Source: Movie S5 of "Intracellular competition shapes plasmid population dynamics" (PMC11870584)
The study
The authors put two plasmid variants into each E. coli DH5α cell as one joined dimer, then split the dimer with an inducible, temperature-sensitive FLP recombinase, so that every cell starts with equal shares of both, and follow the two plasmids as cells divide.

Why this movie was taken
It films a pair of unlike plasmids. One carries mScarlet-I under a weak promoter (ProA). The other carries mWatermelon plus the trimethoprim-resistance gene dfrA under a strong promoter (ProC), with a strong ribosome binding site for dfrA. Cells were inoculated with a razor blade as a 3.8 cm line on agar with arabinose and 0.04 µg/mL trimethoprim, grown 12 h at 37°C, then moved to 30°C to split the dimers; filming starts then. Left: fluorescence time-lapse. Right: histogram of relative fluorescence along the colony boundary, with printed days since induction (0 to 13). On its axis, 0 is blue, 1 is red and middle values olive; red is probably mScarlet-I and blue mWatermelon, but no label says so. No scale bar.

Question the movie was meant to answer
How do the proportions of the two plasmids change in space and time as the population expands?

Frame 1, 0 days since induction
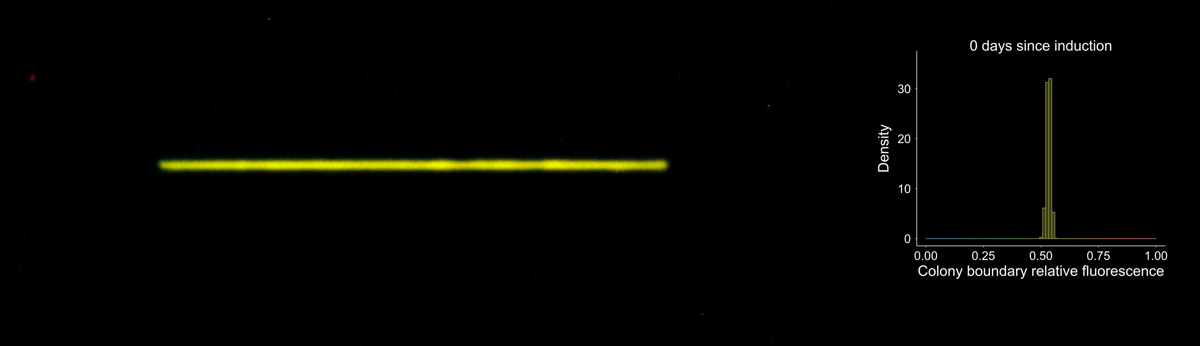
Every E. coli cell in this line should be carrying both plasmids in equal shares, because they have been copied and inherited as one joined dimer during 12 h at 37°C. The move to 30°C now lets arabinose-induced FLP cut the dimer, after which the two variants can replicate and segregate separately. If copies are picked for replication and partitioned largely at random, as is known for many multicopy plasmids, mixed cells will drift toward pure ones.

Selection can act at two levels. Inside a cell, strong ProC expression may slow replication of the mWatermelon–dfrA plasmid; between cells, dfrA should help its carriers grow in trimethoprim, if this low dose limits growth. The movie tests how these forces play out at an expanding edge, where in other bacterial colonies a few front cells found most later growth.

For now the population is a narrow founding strip with both reporters mixed along its whole length and no single-reporter sectors. Its boundary values form one tight peak near 0.53, as expected from linked plasmids. That value reports relative fluorescence, not copy number, and individual cells are unresolved, so the equal shares come from the dimer design rather than from this image.

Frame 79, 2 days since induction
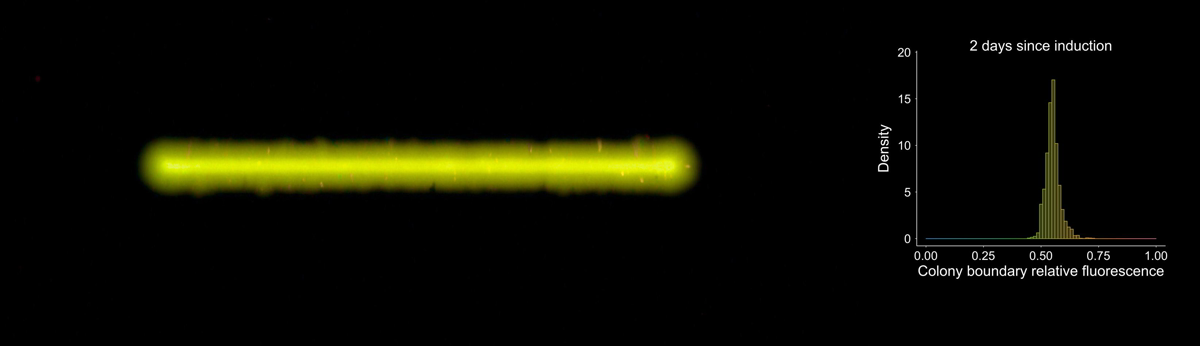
The line of cells is growing outward on all sides, and the first signs of plasmid segregation are appearing at its edge. The strip is now about three and a half times wider, and its new rim is dimmer than the founding strip, probably because the cell layer there is thinner. Most of the rim still mixes both reporters, as expected if multicopy plasmids need many divisions to sort. Unresolved neighbouring cells could also hide some sorting.

A few small clones have become richer in one reporter, probably mScarlet-I. Some stay as specks while the edge moves past, so their lineages have lost the front, by chance or perhaps because they lack dfrA. Others form short outward streaks, and a few still reach the edge. On the lower flank a dark notch showing neither reporter lengthens with the front; it may be a lineage that lost both plasmids or their expression, or only a gap in growth.

The boundary peak dips to about 0.50, then rises to 0.55, broadens, and gains a tail toward 0.7. The study's pScar–pWater pair, filmed the same way, dips and rises over the same days, so reporter expression or maturation probably explains most of that shift. The tail lies almost wholly on the mScarlet-I side, which fits a replication advantage for the weakly expressed plasmid or chance in a few early clones. No clear sector yet favours the dfrA plasmid.

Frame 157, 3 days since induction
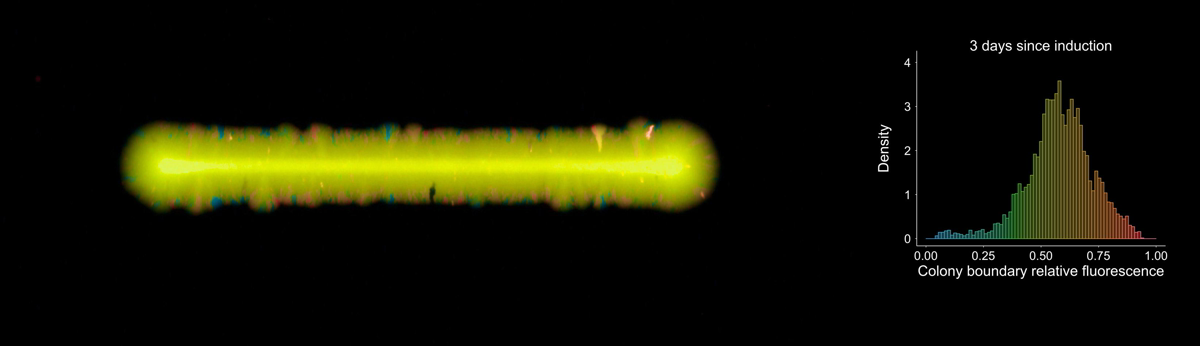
The plasmids are now sorting into different lineages along the growing edge, and in both directions. The boundary peak collapses from about 17 to 3.6 and spreads across almost the whole scale. The mScarlet-I side widens first; the mWatermelon side follows, ending in a small separate cluster near 0.1, probably cells close to pure for the dfrA plasmid. Tiny mWatermelon-rich patches now dot the rim.

Random segregation alone could produce both kinds of clone, so the tail is no longer one-sided. The bulk has moved to about 0.58, with three quarters of the boundary above 0.5. That lean cannot be credited to faster replication of the weakly expressed plasmid, because the pScar–pWater pair reaches nearly the same value by this time. That pair also already has more boundary near both extremes, so sorting here is the slower of the two.

The interior keeps its mixed signal, probably because cells left behind divide little. One mixed streak fans out at the front and turns mScarlet-I-rich at one corner, suggesting its descendants are still sorting. The fan is brighter than other mixed rim, perhaps from more plasmid copies or a thicker cell layer. A nearby strongly mScarlet-I clone stays narrow, flanked by mWatermelon-rich patches; whether dfrA helps those neighbours is not yet clear. The dark streak on the lower flank has lengthened to the edge, as a non-fluorescent lineage would, though a growth gap could too.

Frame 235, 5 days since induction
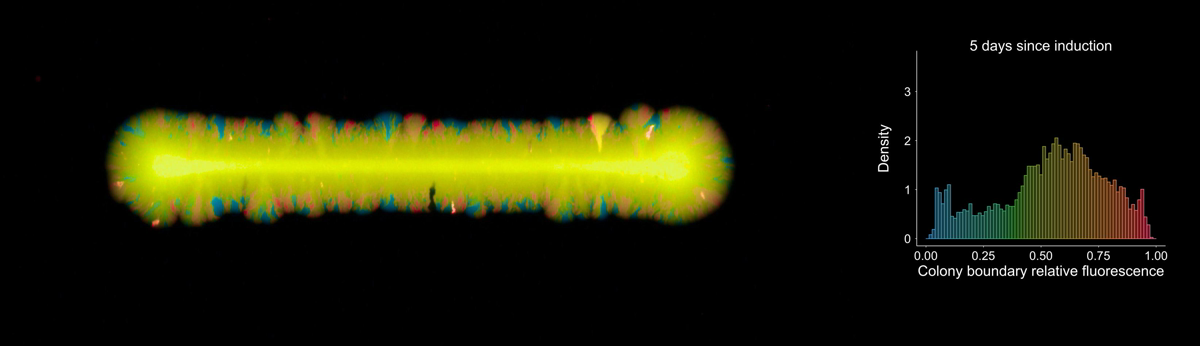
Lineages at the growing edge are now reaching pure or nearly pure plasmid states, which act as end points because a cell that has lost one plasmid cannot remake it. The mixed boundary peak falls from about 3.6 to 2 but stays near 0.6. Density instead piles up at both extremes, first near 0.05–0.1 on the mWatermelon side, then near 0.95 on the mScarlet-I side. Random segregation predicts this two-ended build-up, and the two ends are still nearly equal, with about 6% of the boundary below 0.1 and 5% above 0.9.

The boundary as a whole has nevertheless turned toward mWatermelon: its mean falls from 0.58 to 0.54, because lineages also spread through the values between 0.1 and 0.4. Sorting still lags the pScar–pWater pair, where about 15% already lies at each end.

Patches founded earlier lengthen outward into sectors as the front advances. The mixed fan keeps sorting, and its mScarlet-I-rich corner becomes nearly pure. The neighbouring mScarlet-I clone is left behind while an mWatermelon-rich sector spreads across the front beside it. That fits a dfrA benefit, but chance could do the same: other mWatermelon-rich sectors often sit in notches between bulging mixed or mScarlet-I-rich lobes. Along the flanks mWatermelon patches advance about as fast as mixed edge, so no clear expansion advantage shows yet.

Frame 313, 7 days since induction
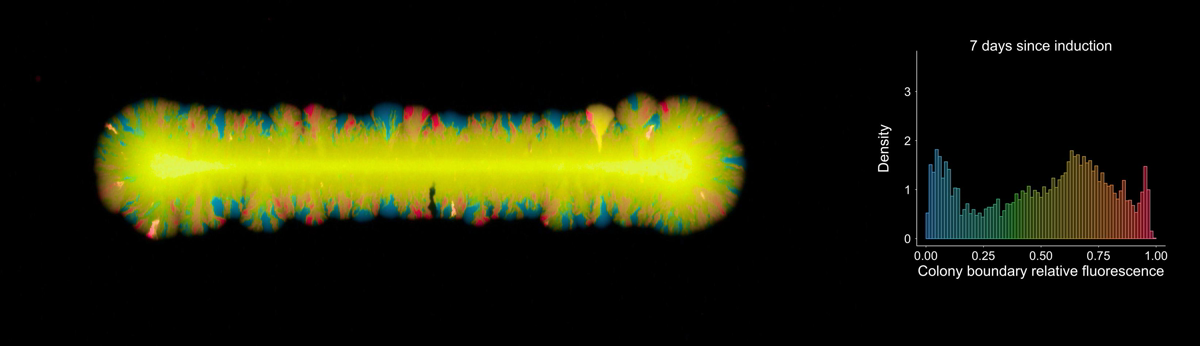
Plasmid sorting is now draining the balanced cell lineages from the front, and more of them end up with the dfrA plasmid. The share of boundary below 0.1 rises from about 6% to 15%, while the share above 0.9 only moves from 5% to 7%. Boundary near 0.5 thins from about 1.5–1.9 to 1. The mean falls from 0.54 to 0.50.

The lineages that still look mixed now centre near 0.65 instead of 0.6. That shift does not by itself show that the weakly expressed plasmid is replicating faster, because loss of balanced and mWatermelon-leaning lineages to the mWatermelon state would leave the same remainder. If such a replication advantage exists, mScarlet-I should be the commoner pure state, and it is not. Better survival or growth of dfrA carriers in trimethoprim may be offsetting it, but chance in founding and widening sectors could too. In the pScar–pWater pair both pure states are about equally common by now.

At the line's right-hand end, an mWatermelon sector lengthens with the front, and one on the lower flank broadens into a rounded lobe. The mWatermelon sector beside the stranded mScarlet-I clone, however, has been closed over by its bulging neighbours, so dfrA did not secure its place at the front.

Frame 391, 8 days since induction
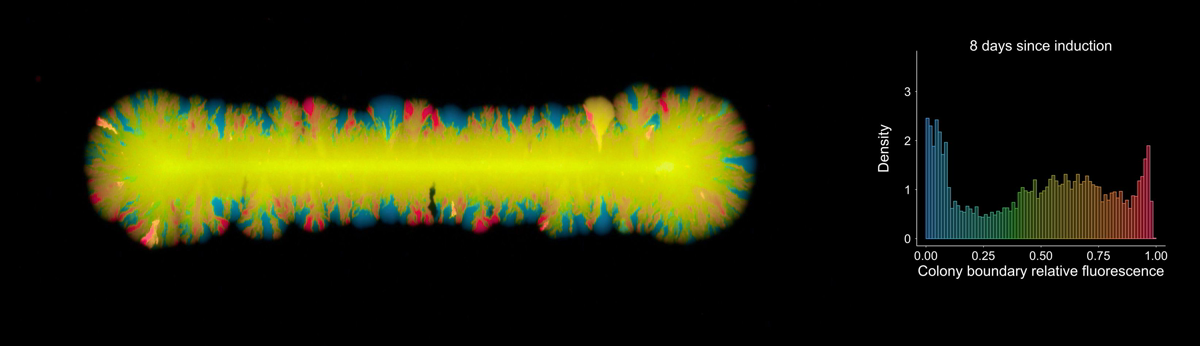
Mixed lineages are still giving way to both pure states as the front keeps advancing, at about 0.3 mm per day on each flank, only gradually slower than before. The mWatermelon extreme climbs from about 1.8 to 2.4 and moves from about 0.05 toward 0. This suggests purer cells, or leftover mScarlet-I being diluted by growth after its plasmid is lost. The share of boundary below 0.1 grows from about 15% to 21%, and the share above 0.9 from 7% to 11%, so both plasmids are being fixed in this interval.

Around the left end, a mixed, mScarlet-I-leaning lineage gives rise to a nearly pure mScarlet-I patch at the rim, while an mWatermelon-rich stretch spreads farther up the same cap. On the lower flank, an mScarlet-I lobe keeps broadening outside an mWatermelon patch. Along the flanks, mWatermelon-rich edge advances no faster than mixed edge, so dfrA gives no visible growth-speed advantage at this dose.

The mixed peak near 0.65 drops from about 1.7 to 1.3 and flattens across 0.45–0.7. The loss falls on the mScarlet-I-leaning lineages, some of which are fixing mScarlet-I, as that patch does. The boundary mean still slides, from 0.50 to 0.48, which leaves room for dfrA selection or chance.

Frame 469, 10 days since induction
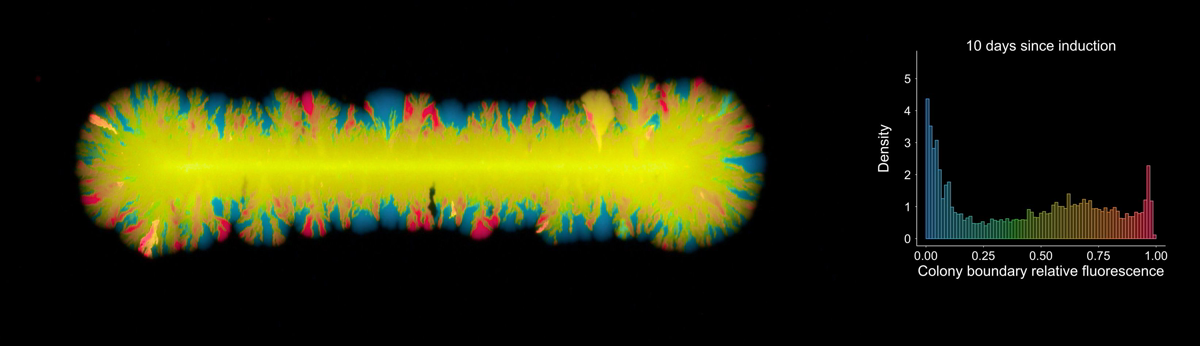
The mScarlet-I lineages stop gaining edge, while lineages carrying only, or nearly only, the dfrA plasmid go on gaining it. The mWatermelon extreme climbs from about 2.4 to 4.4 and piles up at 0, partly because it narrows. Even so, the share of boundary below 0.1 grows from about 21% to 29%, whereas the share above 0.9 stays near 11%. In the pScar–pWater pair, by contrast, both pure states are still growing at this age, so the stalled state here is specifically the one without dfrA. That fits trimethoprim holding such cells back.

The loss falls mainly on lineages between about 0.4 and 0.55, leaving a mixed peak near 0.62–0.7. Remaining mixed cells lean toward mScarlet-I, either from a replication advantage or because the balanced lineages have probably fixed mWatermelon.

Existing sectors mostly lengthen with a slowly advancing front, and the mWatermelon sector at the right tip broadens. Mixed lobes, including the large upper fan, still protrude alongside mWatermelon ones. The dark streak on the lower flank is closed over by its fluorescent neighbours and left behind, so if it is a lineage without either plasmid, it has now lost the front.

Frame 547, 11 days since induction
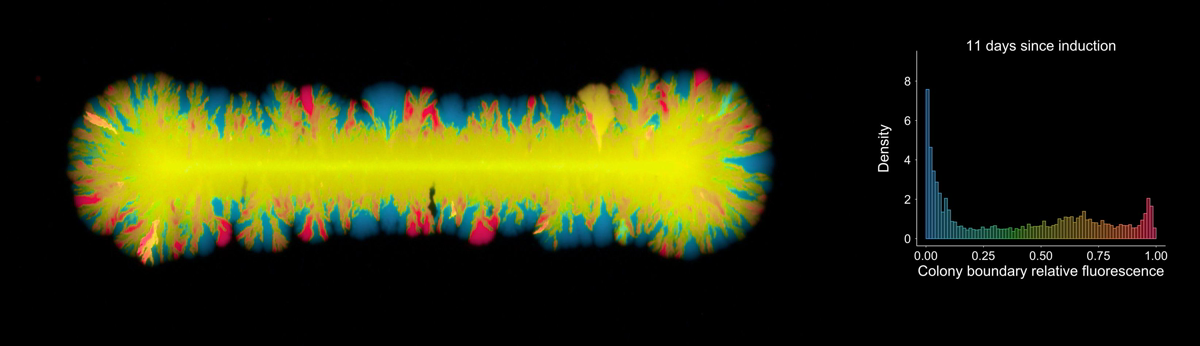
Cells pure or nearly pure for the dfrA plasmid keep taking over the edge, at about the same steady pace as before. The mWatermelon extreme climbs from about 4.4 to 7.6. Part of this is sharpening at 0, as expected if leftover mScarlet-I keeps being diluted, but the share of boundary below 0.1 also grows, from about 29% to 36%.

Mixed lineages pay for it. This time the mScarlet-I-leaning ones, around 0.7–0.85, thin slightly as well, leaving a smaller mixed peak at 0.6–0.7. The mScarlet-I extreme only flickers around 2, with about 11% of the boundary above 0.9, so these losses are not building a matching pure class. An intracellular replication advantage for the weakly expressed plasmid therefore looks insufficient to decide the edge; dfrA selection between cells becomes more plausible, though widening sectors could still spread by chance.

The broad mWatermelon sector at the right tip lengthens with the advancing front. An mScarlet-I lobe on the lower flank still holds its bulge, so this trimethoprim dose evidently does not stop cells apparently lacking dfrA.

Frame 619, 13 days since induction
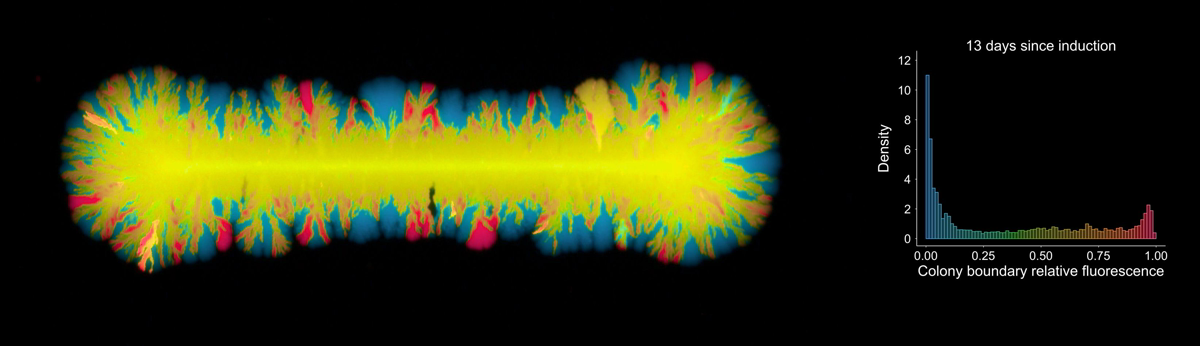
Cells pure or nearly pure for the dfrA plasmid keep gaining edge to the end, without slowing. The mWatermelon extreme climbs from about 7.6 to 11. Sharpening at 0 contributes again, but the share of boundary below 0.1 also grows, from about 36% to 45%. The mixed peak at 0.6–0.7 flattens from about 1.3 into a low plateau, so few front lineages remain undecided.

The mScarlet-I extreme stays near 2, with a slightly fuller shoulder, and the share above 0.9 edges from 11% to 13%, so some mixed lineages may be fixing that plasmid. At the upper right, an mScarlet-I lobe still swells outward beside mWatermelon neighbours, while the right-tip mWatermelon sector lengthens.

Any replication advantage for the weakly expressed plasmid has therefore not won the edge. In the pScar–pWater pair nearly half of the boundary is above 0.9 by now, so the imbalance here is mostly a shortage of pure mScarlet-I cells. dfrA selection against them could explain it, but one colony cannot exclude chance, expression or replication differences without a no-trimethoprim comparison of this same pair. Behind the front, cells remain mixed, preserving the early plasmid state where growth has largely stopped.

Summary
Each E. coli cell starts with both plasmids joined as a dimer, so at day 0 boundary fluorescence forms one tight peak near 0.53. After FLP splits the dimer, the plasmids probably replicate and segregate partly at random, making mixed cells drift toward irreversible pure states. Because expansion happens at the front, edge lineages record this sorting as outward sectors, while the interior stays mixed.

The boundary mean dips to 0.50 on the first day, peaks near 0.58 around day 3, then falls steadily, to 0.54 at day 5, 0.50 at day 7, 0.43 at day 10 and 0.35 at day 13. Pure states appear about equally at day 5 (6% of boundary below 0.1, 5% above 0.9) and then separate. Boundary below 0.1 reaches 15% at day 7, 29% at day 10 and 45% at day 13; boundary above 0.9 reaches 11% by day 8 and ends at 13%. Mixed signal remains behind the front.

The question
Proportions change mainly along the expanding edge. A brief lean toward mScarlet-I ends around day 3, and from then on the dfrA plasmid gains continuously, first as mWatermelon-leaning lineages and then as pure sectors. The interior remains mixed, so the shift in the whole population is smaller than the boundary histogram implies.

The study's pScar–pWater pair, filmed the same way, separates what is special here. It shows nearly the same early dip and lean, so these are not good evidence that the weakly expressed plasmid replicates faster. It then sorts faster and nearly evenly, ending with 35% below 0.1 and 48% above 0.9. The present pair therefore differs mainly in keeping mixed edge longer and making few pure mScarlet-I cells. That fits dfrA selection against cells losing resistance. Yet along the flanks mWatermelon-rich edge advances no faster than mixed edge, so the advantage is not visible as quicker expansion; in other E. coli colonies random undulations of the front also hide such bulges (PMC5728587). Replication bias, expression differences and chance remain alternatives, and the comparison pair may differ in constructs and trimethoprim.

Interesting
1. The upper-right fan, a streak by day 2, remains largely mixed at day 13 although its neighbours sort. It is brighter than other mixed rim, and on days 8–10 strikingly uniform. Its cells may carry an unsplit or re-formed dimer, or a raised copy number. Moderate confidence that it is unusual, low in the cause. Sequence plasmids from picked cells and restreak them to test whether the mixture is stable.

2. A dark streak showing neither reporter opens on the lower flank by day 2, lengthens with the front, and is closed over between days 8 and 10. It may be cells that lost both plasmids or their expression and were outgrown, or a gap in growth that its neighbours filled. Low confidence. Bright-field imaging, then plating cells from the streak, would distinguish these.

3. Mixed stretches between pure sectors persist at day 13 and are wider on average than in the pScar–pWater pair. They may be unsorted lineages that still generate both pure types, mixed cells favoured because they keep dfrA, or partly overlapping neighbours. Low confidence. Single-cell confocal imaging, or plating cells from these stretches across trimethoprim doses including zero, would distinguish these.

